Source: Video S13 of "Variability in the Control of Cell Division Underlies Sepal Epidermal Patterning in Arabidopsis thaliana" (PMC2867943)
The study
The authors image the outer (abaxial) epidermis of living, growing sepals, the green outermost floral organs, follow individual cells and their progeny, and compare the observations with a computational model. Epidermal cells may divide, or may endoreduplicate (copy their DNA without dividing); in plant cells nuclear size tracks DNA content.

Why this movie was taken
It is one of three time-lapse series of the lgo-1 mutant, which carries an amino-acid substitution in SIAMESE RELATED 1, a member of a plant cell cycle inhibitor family; wild type was filmed similarly. One sepal primordium was imaged by confocal microscopy every 6 h for 102 h (18 frames). Each frame is a 3D volume rendering, cropped and registered. Epidermal nuclei (pATML1::H2B-mYFP) are gold and cell walls (propidium iodide) green, by the paper's description of this series. Dots were added by hand: a tracked cell and all its progeny keep one colour. White outlines mark daughter nuclei of a division. Single view; no printed clock or scale bar.

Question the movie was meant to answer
In this mutant, when and how often do individual sepal epidermal cells divide, and how do their nuclei change over time?

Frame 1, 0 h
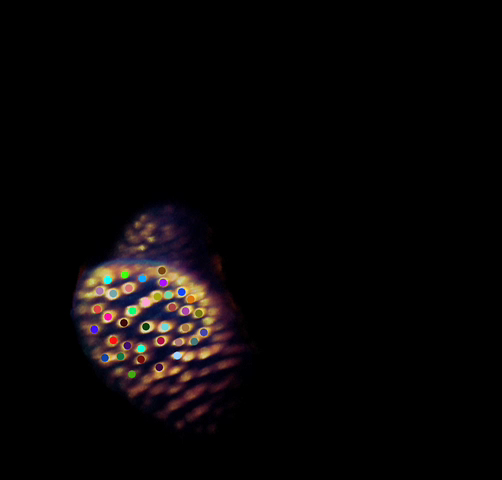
The abaxial epidermis of a young sepal is a single sheet of cells, still at the proliferative primordium stage. The H2B-mYFP reporter, driven by the epidermal ATML1 promoter, marks chromatin in each cell. The nuclei are small, closely packed and broadly similar in size, with none standing out as enlarged, so nothing here suggests that any cell has gone far into endoreduplication, although the dots hide part of each nucleus. The smeared nuclei on the flanks are probably optical stretching rather than elongated nuclei. The dimmer nuclei on the dome beyond the sepal's upper margin probably belong to other floral tissue behind it.

In wild-type sepals, each epidermal cell either keeps dividing or leaves mitosis and endoreduplicates. Early exit gives a cell more time to enlarge and multiply its DNA, while its neighbours divide into small cells. SIAMESE-family proteins are known to restrain cyclin-dependent kinase complexes, blocking mitosis while DNA replication continues. With SMR1 altered in lgo-1, cells might miss that early exit and keep dividing, leaving few large nuclei.

The nearly forty marked cells, each in its own colour, are the founders whose lineages will test this. No daughter pairs are outlined yet, so this frame is a baseline and says nothing about division rate.

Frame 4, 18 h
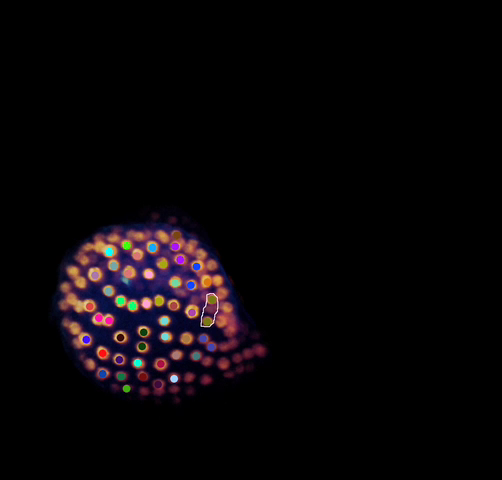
Epidermal cells are now dividing asynchronously as the sepal expands: 12 of the 37 or so founders divide once, four by 6 h, seven more by 12 h and only one by 18 h. None divides twice, and most basal founders have not divided. The pulse may be chance among few cells rather than real synchrony.

Most daughter pairs lie roughly along the base-to-tip axis, implying new walls across that axis and adding cells along the sepal's length; two pairs lie side by side.

Several nuclei in the middle of the sepal were comparatively large at 6 h and split by 12 h. Those were probably in G2 with replicated DNA, so a larger nucleus does not by itself mean endoreduplication. Some undivided cells now have fairly large nuclei, and only later frames can show whether they divide.

The flank nuclei now look round, supporting optical stretching earlier. The growing sepal tip has probably covered much of the dome behind it, though tilt may contribute.

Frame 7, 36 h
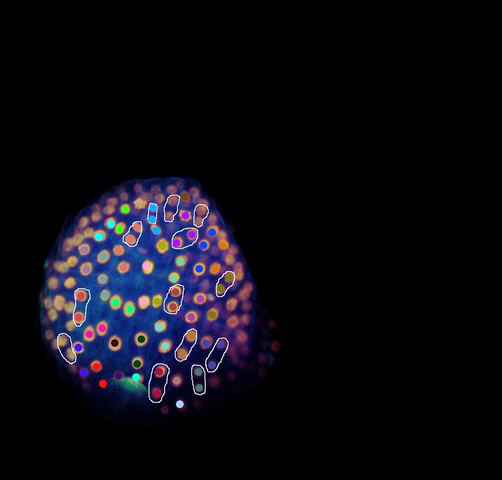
Division accelerates across the epidermis and lineages begin their second round. Fourteen more founders divide for the first time, bringing the total to about 26, and eight daughters divide again, the first, blue-dotted, by 24 h. Near the tip, one sky-blue-dotted daughter divides about 12 h after its own birth, while spring-green and pale-pink sisters farther down, in the middle of the sepal, have not divided since their early split, so cycle length varies widely, even between sisters. An undotted nucleus near the tip is star-shaped, probably condensed chromosomes in early mitosis.

Basal founders that had lagged (crimson, red, tan) now divide too. The tan-dotted nucleus was one of the largest at 30 h and then split, again fitting G2 rather than commitment to endoreduplication. Most new pairs still lie roughly base to tip, as nuclei spread apart with growth.

About seven visible founders remain undivided; four basal ones have left view, so their fate is unknown. Continued division fits weakened SMR1 restraint, but wild-type cells also divide now, so it is not yet diagnostic.

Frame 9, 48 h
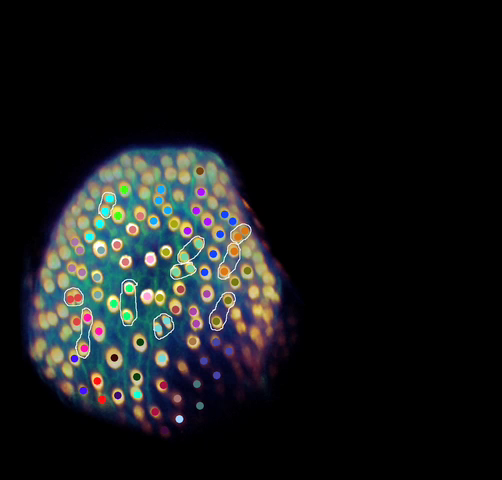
The epidermis is now mainly in its second round of division: about 20 marked divisions complete over these 12 h, split evenly between the two steps, and all are by daughters rather than founders. Around ten lineages now hold four or more cells. Both orange-, both seafoam- and both mauve-dotted sisters divide within the same 6 h, whereas the cyan-dotted sisters divide one step apart. Two of the three blue-dotted cells divide by 42 h: one had waited since about 6 h, while its niece already makes the clone's third division.

Cycle length still varies. A red-dotted flank daughter divides about 12 h after birth, but one spring-green-dotted cell divides only now, after roughly 30 h or more. Its long pause was therefore delay, not exit from mitosis; its sister and the pale-pink-dotted sisters still wait. The star-shaped nucleus near the tip split by 42 h, supporting early mitosis.

New pairs lie lengthwise, obliquely or side by side, so divisions now also partition the sepal's width. Most basal lineages are quiet. The undivided black-dotted founder has a conspicuously large nucleus, making it a candidate for endoreduplication, though G2 remains possible. The overall brightening at 48 h includes the walls, so it is not evidence of more DNA.

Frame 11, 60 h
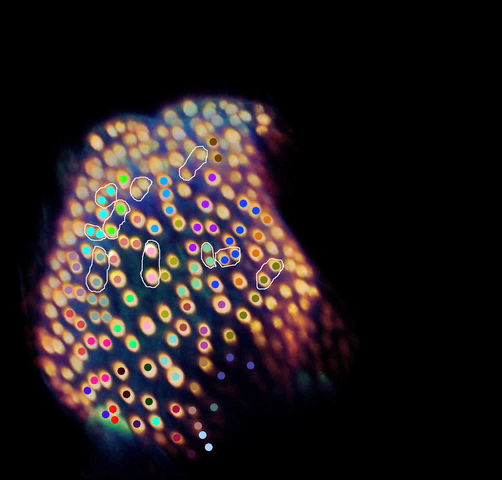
Division continues throughout the epidermis, with about 19 marked divisions over 12 h, and several lineages have entered their third round. The salmon-, purple-, cyan-, blue- and olive-drab-dotted clones now hold five to seven cells. A seafoam-dotted cell born by 48 h has split again by 60 h, a cycle of roughly 12 h. In contrast, one pale-pink-dotted sister divides only now, after at least 40 h, while the other still waits.

The black-dotted founder, flagged at 48 h as a candidate for endoreduplication, divided by 54 h, so its large nucleus was probably in G2. Brown-dotted and two basal founders also divide for the first time. Such late mitoses fit weakened SMR1 restraint, although this movie alone cannot show that these cells would have exited in wild type.

Nuclei spread apart as the cells enlarge. Remaining candidates for endoreduplication include the undivided pale-pink-dotted cell and a pale-turquoise-dotted cell toward the base, both with fairly large nuclei, but no nucleus yet stands far above the rest.

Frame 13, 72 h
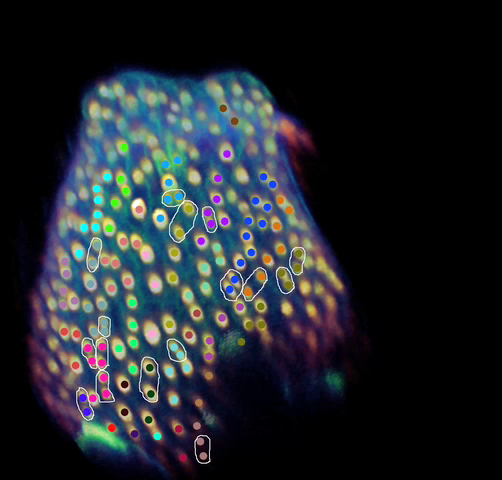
Division roughly doubles, to about 35 marked events in 12 h, more than the larger cell population alone would explain. It remains patchy: three of the four orange-dotted cells divide while one waits, and the blue-dotted clone reaches 11 cells. A lime-dotted cell near the tip, born by 60 h, splits again by 66 h, so its cycle took less than 12 h. Nearer the base, three of four magenta-dotted cousins split within one 6 h step, so related cells may share similar cycle timing.

The large pale-turquoise-dotted nucleus flagged at 60 h divided by 66 h; like the black-dotted founder's, it was probably in G2. The upper dark-green-dotted sister also divides, while two basal founders (aqua and dark indigo) still appear undivided.

Nuclear sizes now diverge more clearly, with small new daughters beside a few larger nuclei. The remaining pale-pink-dotted sister has not divided since its early birth and now has one of the largest nuclei, making it the strongest endoreduplication candidate; a salmon- and a sky-blue-dotted cell toward the tip are weaker ones. Altered SMR1 may favour continued mitosis, but long pauses still occur. Several basal cells have left view, so their divisions go uncounted.

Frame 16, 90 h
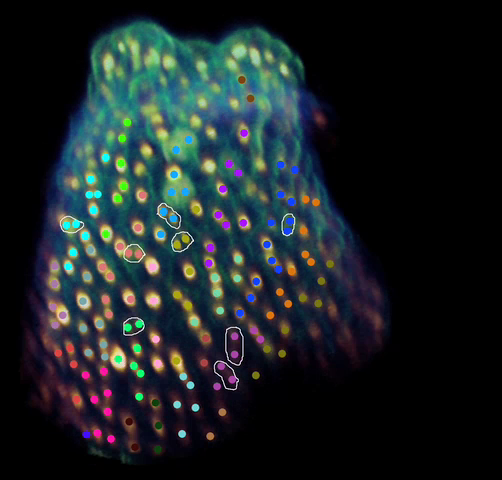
The epidermis keeps dividing, but more slowly: about 25 marked divisions over these 18 h, compared with 35 in the previous 12 h. Part of the drop may come from basal cells leaving view.

All three endoreduplication candidates from 72 h divided. The salmon- and sky-blue-dotted cells split by 78 h, and one sky-blue daughter split again by 90 h. The pale-pink-dotted sister divided by 84 h, after at least 66 h, so even a very long pause with a very large nucleus did not end its mitotic capacity. Late mitosis like this fits weakened SMR1 restraint. One spring-green-dotted nucleus now stands out as the largest; the aqua- and dark-indigo-dotted founders left view still unsplit.

Near the tip, two side-by-side sky-blue-dotted pairs have not divided again and now sit in rounded, diffusely glowing cells. They are probably young guard cells, suggesting that stomatal differentiation has begun there while neighbours still cycle, though no pore is visible.

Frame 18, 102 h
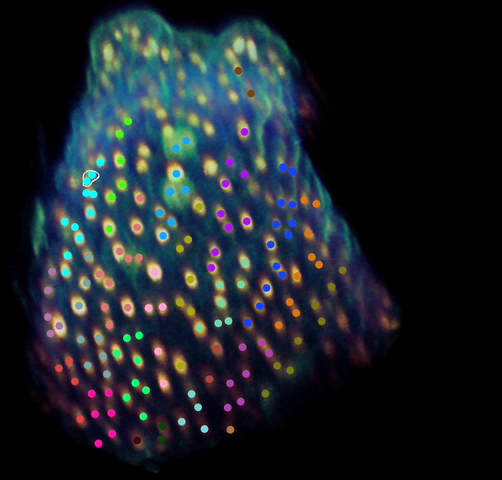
The epidermis now slows its division sharply: only four marked divisions occur in 12 h, three by 96 h and one by 102 h, against about 25 in the preceding 18 h. Only a few basal cells leave view and most tracked cells remain, so basal losses cannot explain this drop. Proliferation is probably winding down, so weakened SMR1 restraint has not produced indefinite cycling.

The largest spring-green-dotted nucleus, flagged at 90 h, divided by 96 h into two well-separated daughters with clearly smaller nuclei. This cell was born by 12 h and had not divided since, so it returned to mitosis after at least 78 h, the longest pause seen. A prolonged G2 would explain this, but extra DNA replication before mitosis is not excluded. Large nuclei persist in undivided pale-pink-, salmon- and mauve-dotted cells; a longer record would be needed to separate late G2 from endoreduplication.

The sky-blue pairs remain undivided in their glowing cells, supporting young guard cells. A salmon-dotted pair born by 90 h now shows similar faint glow, perhaps another stoma. The side-by-side pale-pink and seafoam pairs could be stomatal too, but this is unproven.

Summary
The sepal epidermis grows as a single sheet in which each cell either divides or pauses, and a pausing cell may replicate its DNA. At 0 h the nuclei are small and similar. Twelve of about 37 founders divide by 18 h, and second rounds begin by 24 h. Marked divisions number 22 between 18 and 36 h, about 20 per 12 h until 60 h, then about 35 between 60 and 72 h. About 25 follow by 90 h, but only four between 90 and 102 h, so proliferation is probably ending.

Cycles last from under 12 h (a lime-dotted cell) to at least 78 h (a spring-green-dotted cell). Nuclei spread apart as cells enlarge, and their sizes diverge from about 72 h. Yet the cells flagged for large nuclei mostly went on to divide. SIAMESE-family inhibitors are known to slow G2 and promote DNA replication without mitosis (PMC9505245), so these late divisions fit weakened SMR1 restraint. By 90–102 h, sky-blue-dotted pairs near the tip are probably young guard cells.

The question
Partly answered. Individual division timing is clear to within 6 h: divisions are asynchronous, peak at 60–72 h and nearly stop by 102 h. Over 102 h, clones range from one or two cells to more than ten, as in the blue-dotted lineage. All six cells flagged for large nuclei between 48 and 90 h divided: black-dotted by 54 h, pale-turquoise by 66 h, salmon and sky-blue by 78 h, pale-pink by 84 h and spring-green by 96 h. Nuclear size alone therefore did not reveal mitotic exit. Some large nuclei remain at 102 h, with DNA content unknown. Every founder lineage still in view at 102 h has divided. In a comparable wild-type series (Video S3), at least five founders stay single through 96 h, two of them with the largest nuclei I measured there. That contrast fits loss of early mitotic exit in the mutant, but it rests on one sepal each, and basal losses undercount divisions here.

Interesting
1. Several cells paused for 30 to at least 78 h, built large nuclei, then divided. They may have waited in G2, or perhaps endoreduplicated before returning to mitosis. The late divisions are certain, the cause is not. Integrated H2B-mYFP signal in mothers and daughters, calibrated against known ploidy, with an S-phase marker such as PCNA, would separate these.

2. Side-by-side sky-blue pairs, born by 66 and 72 h near the tip, stopped dividing in rounded, glowing cells, suggesting that stomata form there first while proliferation continues elsewhere. In sepal epidermis only guard cells contain chloroplasts, and maturation runs from tip to base (PMC9931181), so the glow may be partly chlorophyll. Moderately sure they are guard cells; less sure of a tip-to-base order here, since basal cells are poorly seen. A guard-cell reporter and longer imaging would test both.

3. Sisters often divided within the same 6 h step (mauve, orange, seafoam, spring-green and olive-drab pairs, and three of four magenta cousins), yet other sisters differed by tens of hours. Relatives may inherit cycle timing, or neighbours may share local cues. Low to moderate confidence, because sisters are also neighbours and chance matches are expected. Comparing timing among relatives and unrelated neighbours at equal distance, across sepals, would test this.

